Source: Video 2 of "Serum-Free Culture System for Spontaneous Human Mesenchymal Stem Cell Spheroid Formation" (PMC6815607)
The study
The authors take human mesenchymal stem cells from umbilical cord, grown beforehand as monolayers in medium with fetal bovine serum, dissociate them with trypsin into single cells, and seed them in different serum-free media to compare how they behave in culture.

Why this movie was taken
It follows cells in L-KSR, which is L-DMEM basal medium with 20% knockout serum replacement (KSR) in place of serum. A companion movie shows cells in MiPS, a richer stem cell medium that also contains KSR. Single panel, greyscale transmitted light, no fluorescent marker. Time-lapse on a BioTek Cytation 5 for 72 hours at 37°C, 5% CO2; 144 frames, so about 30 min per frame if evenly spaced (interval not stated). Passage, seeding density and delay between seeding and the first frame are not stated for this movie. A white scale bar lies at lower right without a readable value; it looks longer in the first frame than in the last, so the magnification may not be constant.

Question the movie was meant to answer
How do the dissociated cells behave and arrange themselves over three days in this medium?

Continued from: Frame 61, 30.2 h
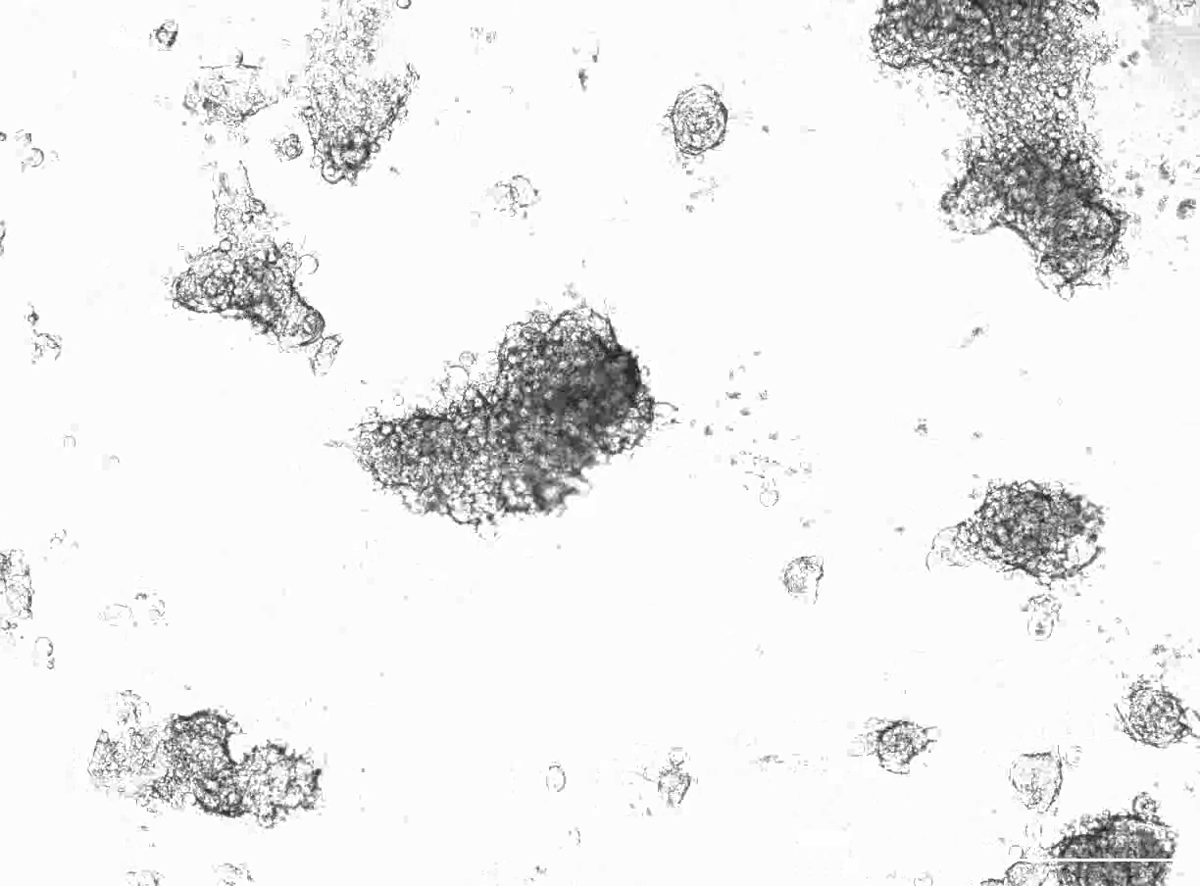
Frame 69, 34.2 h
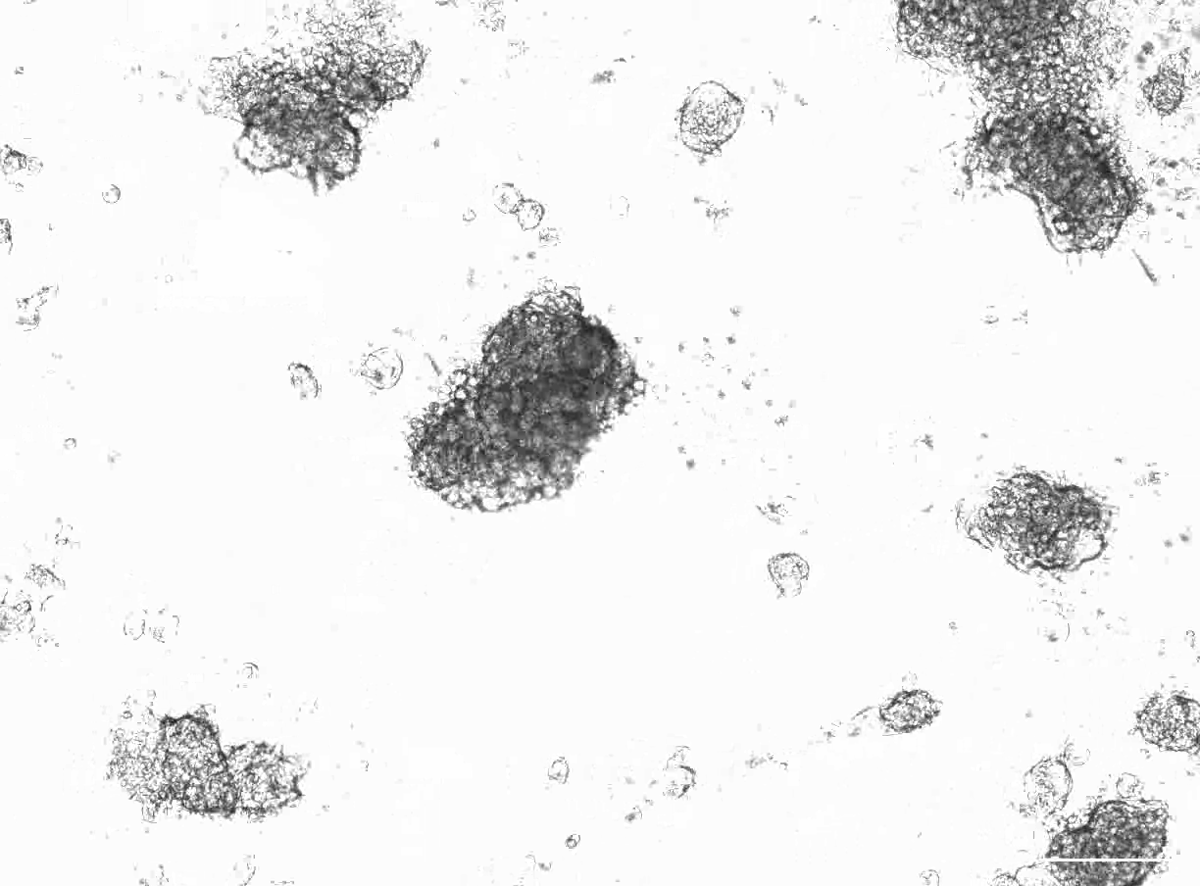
Another tether recoils between 31.2 and 31.7 h, and here the recoil joins two aggregates. The cluster hanging from the thin strand vanishes from its site just as the group above becomes a dense, lobed mass, so it was most likely pulled up along the strand. Afterwards the lobes persist, suggesting that contact is fast but cell mixing and rounding are slow.

Half an hour before that, between 30.7 and 31.2 h, the central aggregate's long arm retracts abruptly, shortening the body by about 8%. It then loses about the same again over three hours as its dark interior becomes more even. The step shows that residual grips were still holding the arm. Actomyosin tension explains both recoils, and because they fall in successive half hours, a single disturbance of the dish is a weak explanation.

More slowly, the large mass draws up its lower lobe and shortens its neck, while the oval loses its tail. A small aggregate trails a broken line, perhaps retraction remnants. A small round body crosses the bare ground from the lower edge between 31.2 and 33.2 h and stops beside the central aggregate. Its path of many body widths in two hours is too fast for spreading or crawling, so it was probably rolling or drifting in the medium, unattached.

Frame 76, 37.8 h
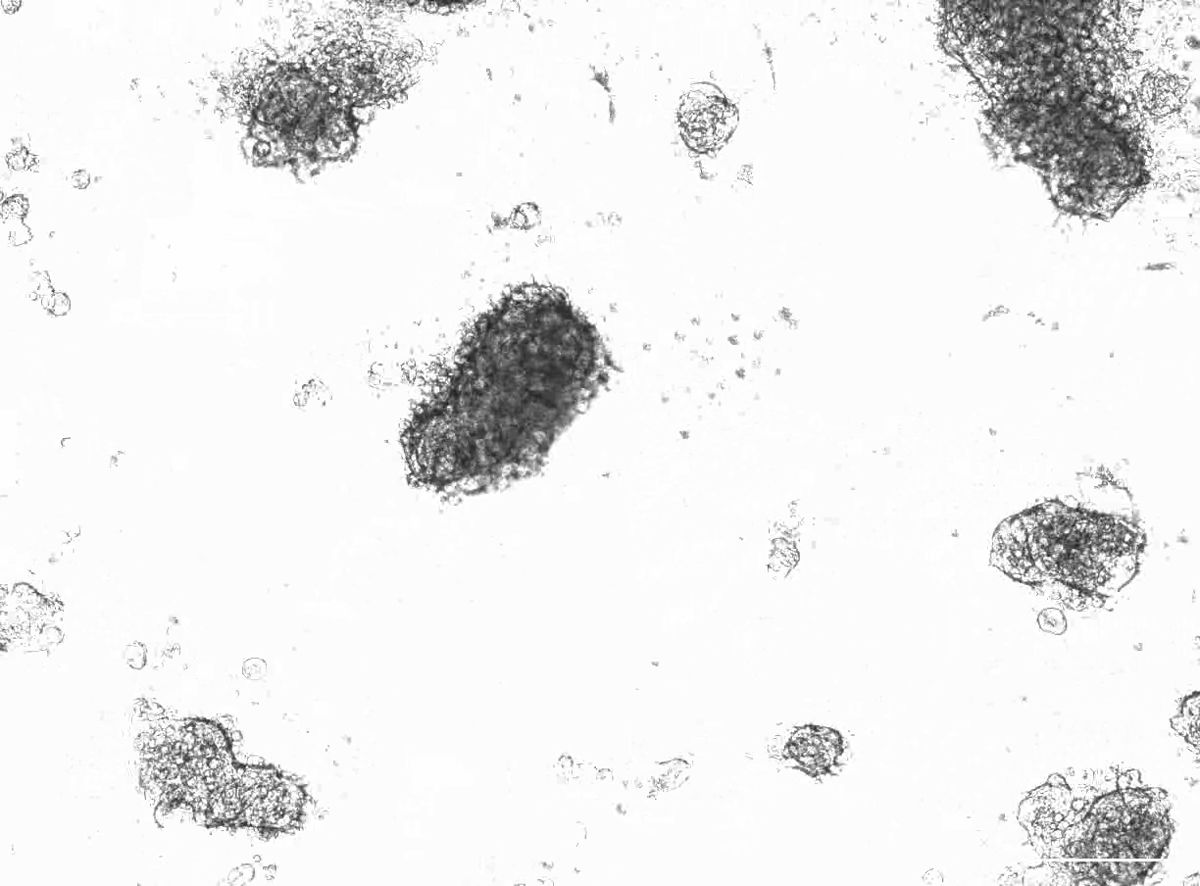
Contact has already joined neighbouring lobes, and the slower work of fusing them is now visible. The central aggregate loses the crease between its lobes, and by about 36.3 h it is a darker, more even, narrower oblong. Strengthening cell contacts and cortical tension probably smooth the boundary, though cells still lie loosely along its edge. The large mass pulls its lower lobe upward, and its formerly loose neck thickens and darkens. The two-lobed cluster gathers in its loose fringe but keeps its notch, so fusion proceeds at different rates.

Grips on the plastic still set the pace. Between 35.2 and 36.8 h the small aggregate travels along its broken line, then stops as a rounder body. My last note called that line retraction remnants; it was more likely a tether or guiding track. The oval shifts between 36.3 and 36.8 h and becomes better bounded, perhaps after losing an anchor.

A few thin spindle forms in the bare ground may be attached cells, but general spreading is still absent.

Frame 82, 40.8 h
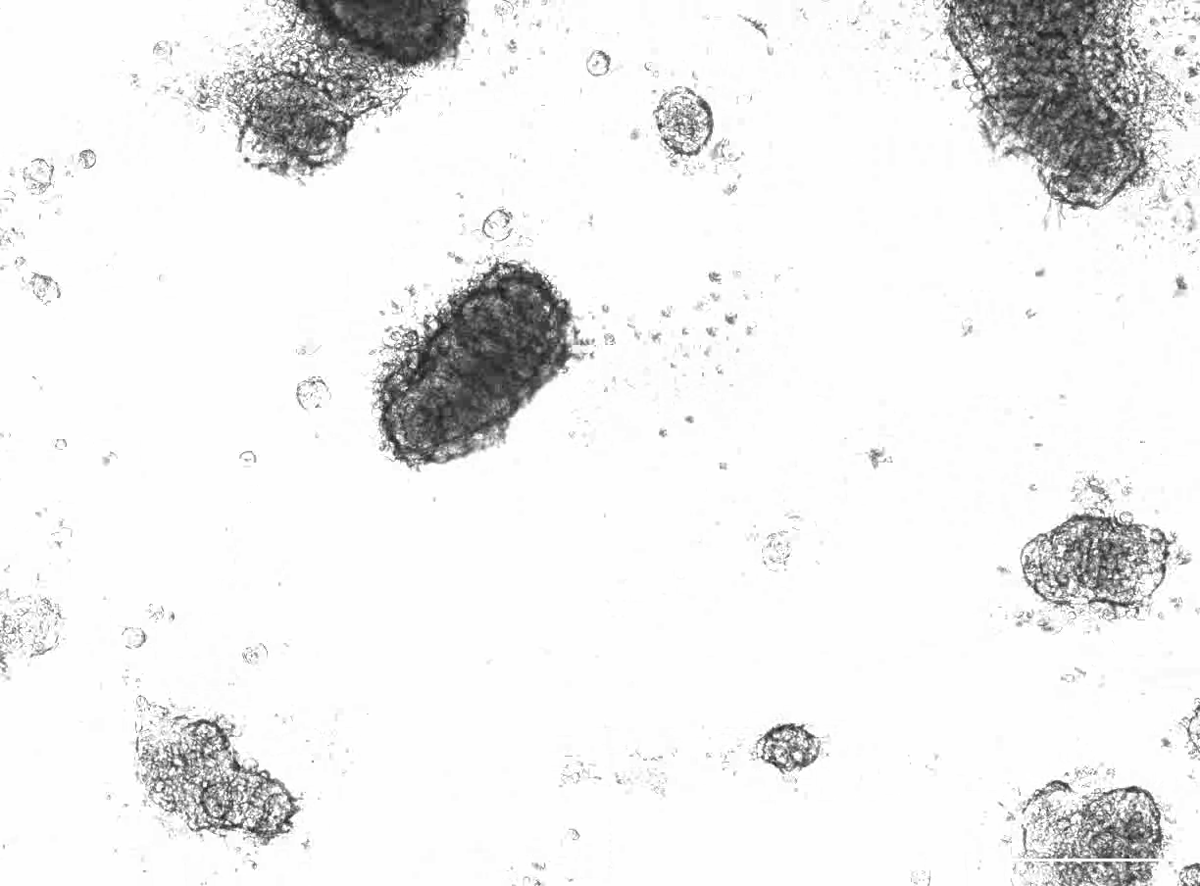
The aggregates are now smoothing their surfaces, as expected when strengthening cell contacts and cortical tension minimise the exposed border. The central aggregate takes in or loses the loose cells along one flank; that indentation has straightened by 40.3 h, leaving an oblong with a continuous, denser rim. It still bears a rough fringe, so compaction is incomplete. It also shifts slightly, mostly after 39.8 h, while the cluster near the lower edge stays put, so it is probably weakly anchored.

Whole aggregates are also still converging. A dense, smooth-edged body shows at the field's upper edge from about 38.5 h, then advances and meets the loose cells of the neighbouring cluster. Those cells could be towing it, but passive drift is possible.

Other bodies gain cleaner borders before they change shape. The oval's outline sharpens while it stays about one and a half times as long as wide, and the lower aggregate resolves into two rounded lobes with a persistent notch, so fusion lags behind contact.

Most of the spindle forms I called possible attached cells are gone from their places, so any attachment was brief, or they were drifting debris.

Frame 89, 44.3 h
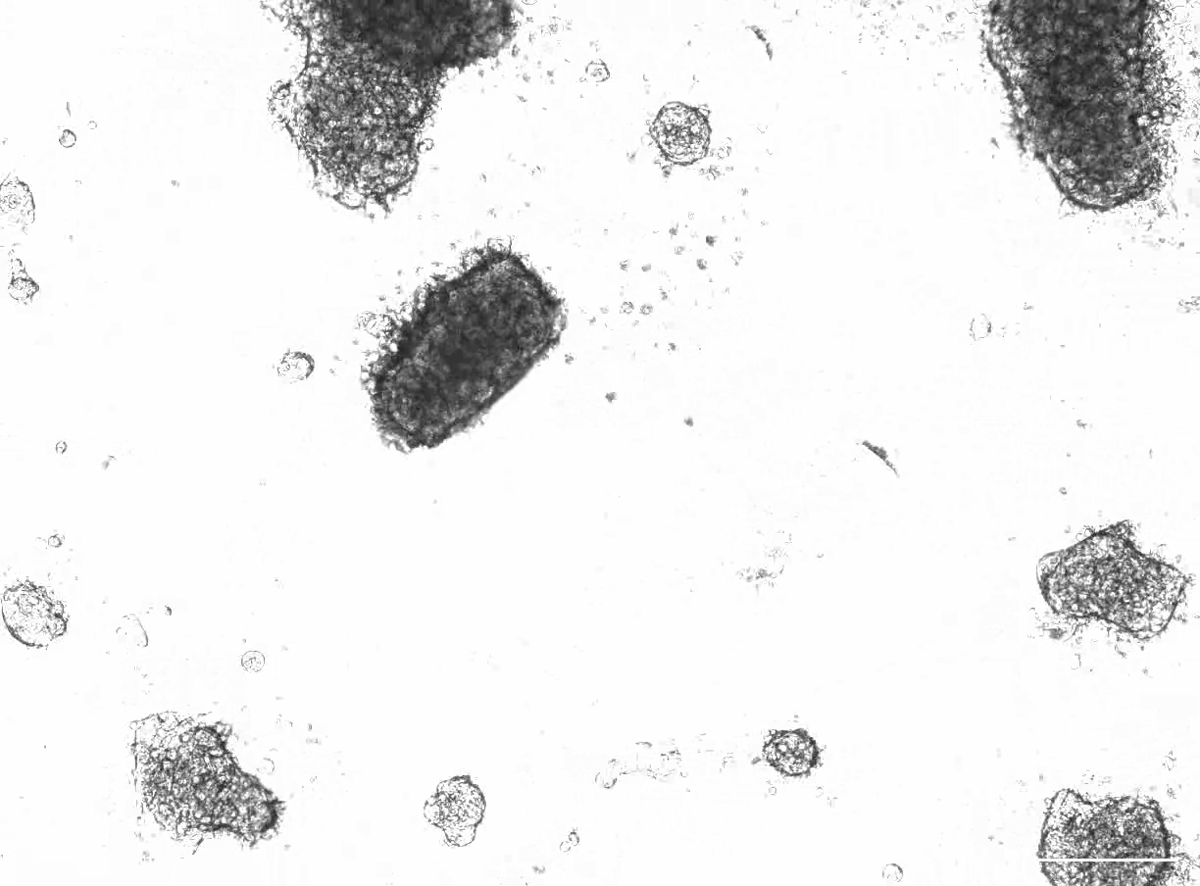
Cohesion is still recruiting and reshaping groups, rather than driving every aggregate steadily toward a sphere. The central aggregate captures a small round body, which comes closer over about two hours, touches by 43.8 h and blends into the rim by 44.3 h. Tethering by cell processes or passive drift could bring them together; adhesion probably holds them. Meanwhile, the aggregate's far flank straightens as its protruding cells are drawn in or lost.

The loose cells meeting the dense body gather from a spread fringe into one broad lobe joined to it, so that contact is becoming a union. The large mass absorbs the bulge of its lower lobe into a more continuous margin, and both lower clusters partly fill their notches.

The oval instead develops a peak and a concave border, perhaps from recruited cells or uneven grips on the plastic.

A small aggregate appears on bare ground near the lower edge by 44.3 h. It either settled from suspension or rolled in from outside the field, as another round body did earlier, so loose aggregates are still moving above the plastic. A spindle-shaped body persists from about 42.3 h, but could be an attached cell or debris.

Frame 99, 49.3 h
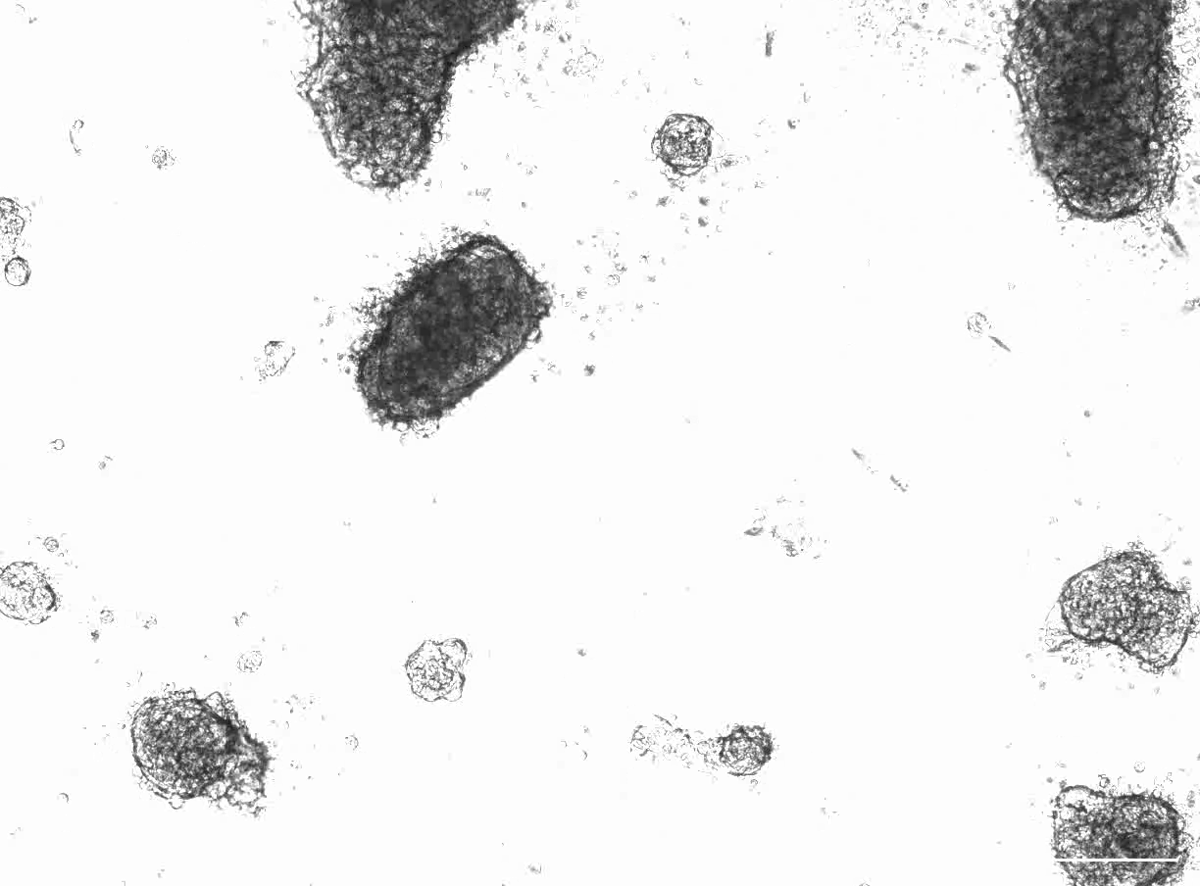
The surviving anchors are yielding and the aggregates they held are rounding up, still in steps. The angular cluster near the lower edge keeps a spread corner until about 45.3 h, then by 45.8 h draws it into a dense rounded lobe, leaving a looser side lobe that compacts more slowly. The oval loses its peak by about 47 h, but fine lines still run from one flank, probably residual processes or retraction fibres under actomyosin tension.

Above the central aggregate, the joined lobe narrows, darkens and pulls its tip toward the dense body, so that union is progressing to fusion. The central aggregate changes little in size but gains a smoother, more continuous rim, as expected of strengthening surface cohesion.

The small aggregate beside the loose trail creeps back to it, suggesting a tether. The aggregate that arrived at 44.3 h jumps more than its own diameter by 44.8 h, so it was barely attached, but then stays put. The spindle thins in the middle to two tapered ends at about 46 h and fades, then is back on the same line by 49.3 h. It is therefore held to the plastic, though a stretched thin cell and a strand of debris would look alike here.

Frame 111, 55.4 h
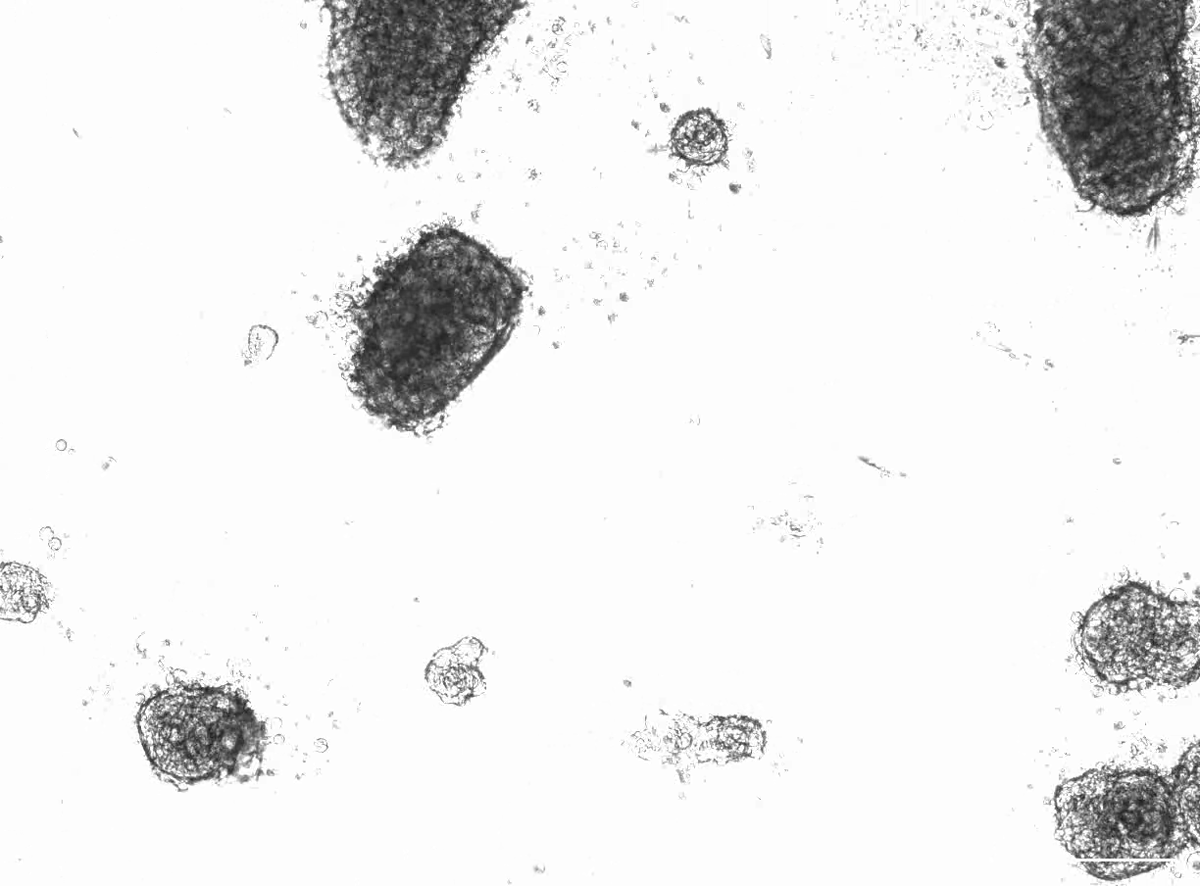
The aggregates are now behaving more like cohesive droplets, with surface tension reshaping bodies that have already fused. The central oblong becomes shorter and broader gradually, its length falling and its width rising by about 6% while its outline area stays constant, as expected if cells rearrange to reduce exposed surface rather than being lost. Its long axis also turns by about 15 degrees, so a partial roll may contribute. It keeps a rough fringe on one flank. The two-lobed cluster near the lower edge takes in its side lobe gradually, leaving only a dark bulge by 55.4 h. The upper lobe draws its tip back, and the small round aggregate darkens and becomes nearly circular without shrinking, so its outline tightens before its volume visibly changes.

By 50.3 h the oval has shifted and changed outline, and the fine lines on its flank are gone, supporting the view that they were load-bearing attachments. It then moves closer to the cluster below, which by 52.4 h touches another body arriving from outside the field.

Cohesion is not uniform: the small aggregate on the loose trail opens into an elongated group, through renewed adhesion, weakening contacts or cell injury. On the open ground the thin spindle holds its place throughout, which suits an attached cell better than drifting debris.

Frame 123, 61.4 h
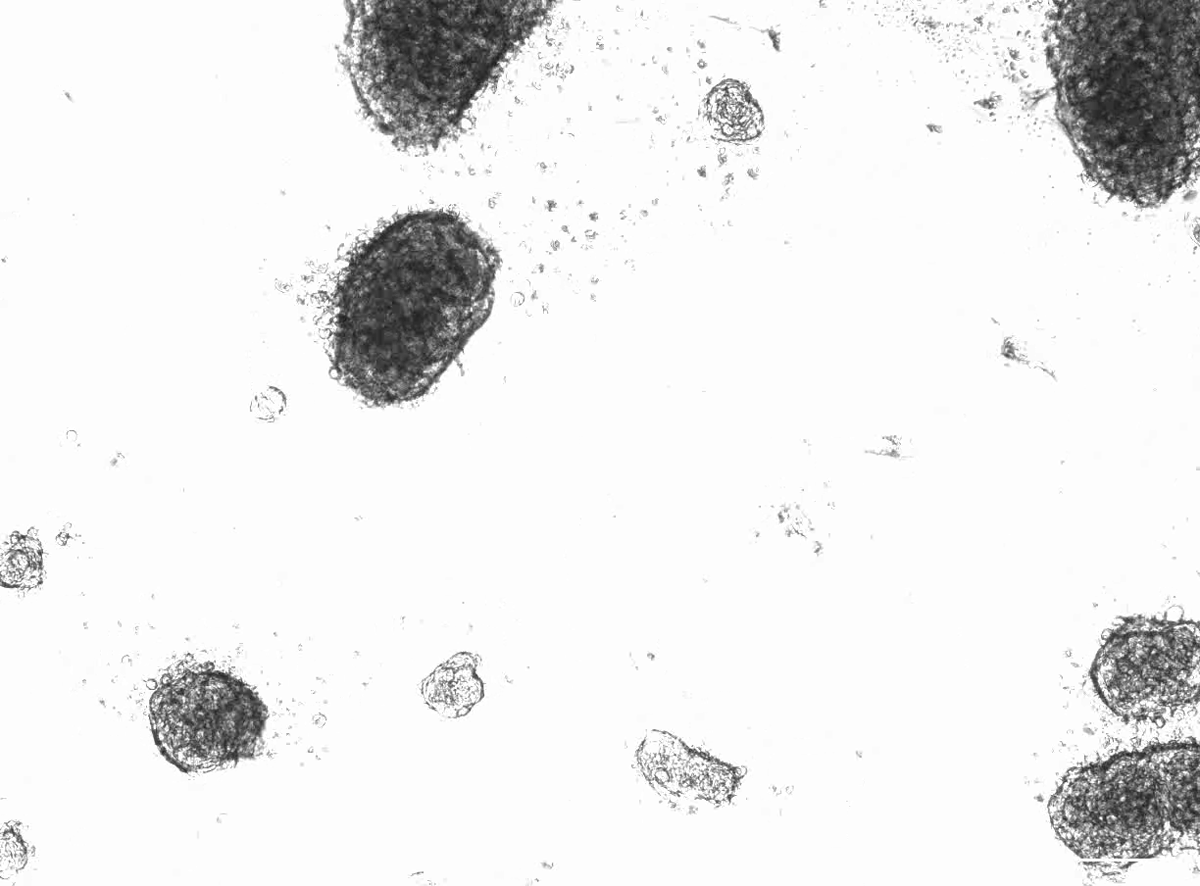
Surface cohesion is now finishing bodies already joined, while a few single cells begin to spread on the plastic. The central aggregate's straight flank and corner curve gradually, and its fringe thins, leaving small round cells outside. Cortical tension and cell rearrangement probably drive this. From 58.4 h a thin process projects from one flank, perhaps a protrusion or residual tether, and a round cell beside the rim becomes separate, so sorting also leaves or sheds cells.

The two touching bodies near the lower edge fuse into one elongated body with a continuous upper border, while the oval above comes close without clearly joining. The rounded lower cluster takes in its looser side. The group on the loose trail, which I suspected might be failing, regains a continuous outline by about 57.4 h and becomes bean-shaped by 61.4 h, so its opening was reversible.

On open ground, a round body loses its outline by 56.4 h and a tapered form takes its place by 57.4 h. By 59.4 h it is an angular cell with processes in two directions, and it is still there at 61.4 h. A round cell gaining integrin grip on the plastic would look like this, although a neighbouring spindle could have moved in. Beside the large mass, angular bodies and thin processes from its border appear from about 57 h. Their persistence favours attached cells over debris, though viability is unproven.

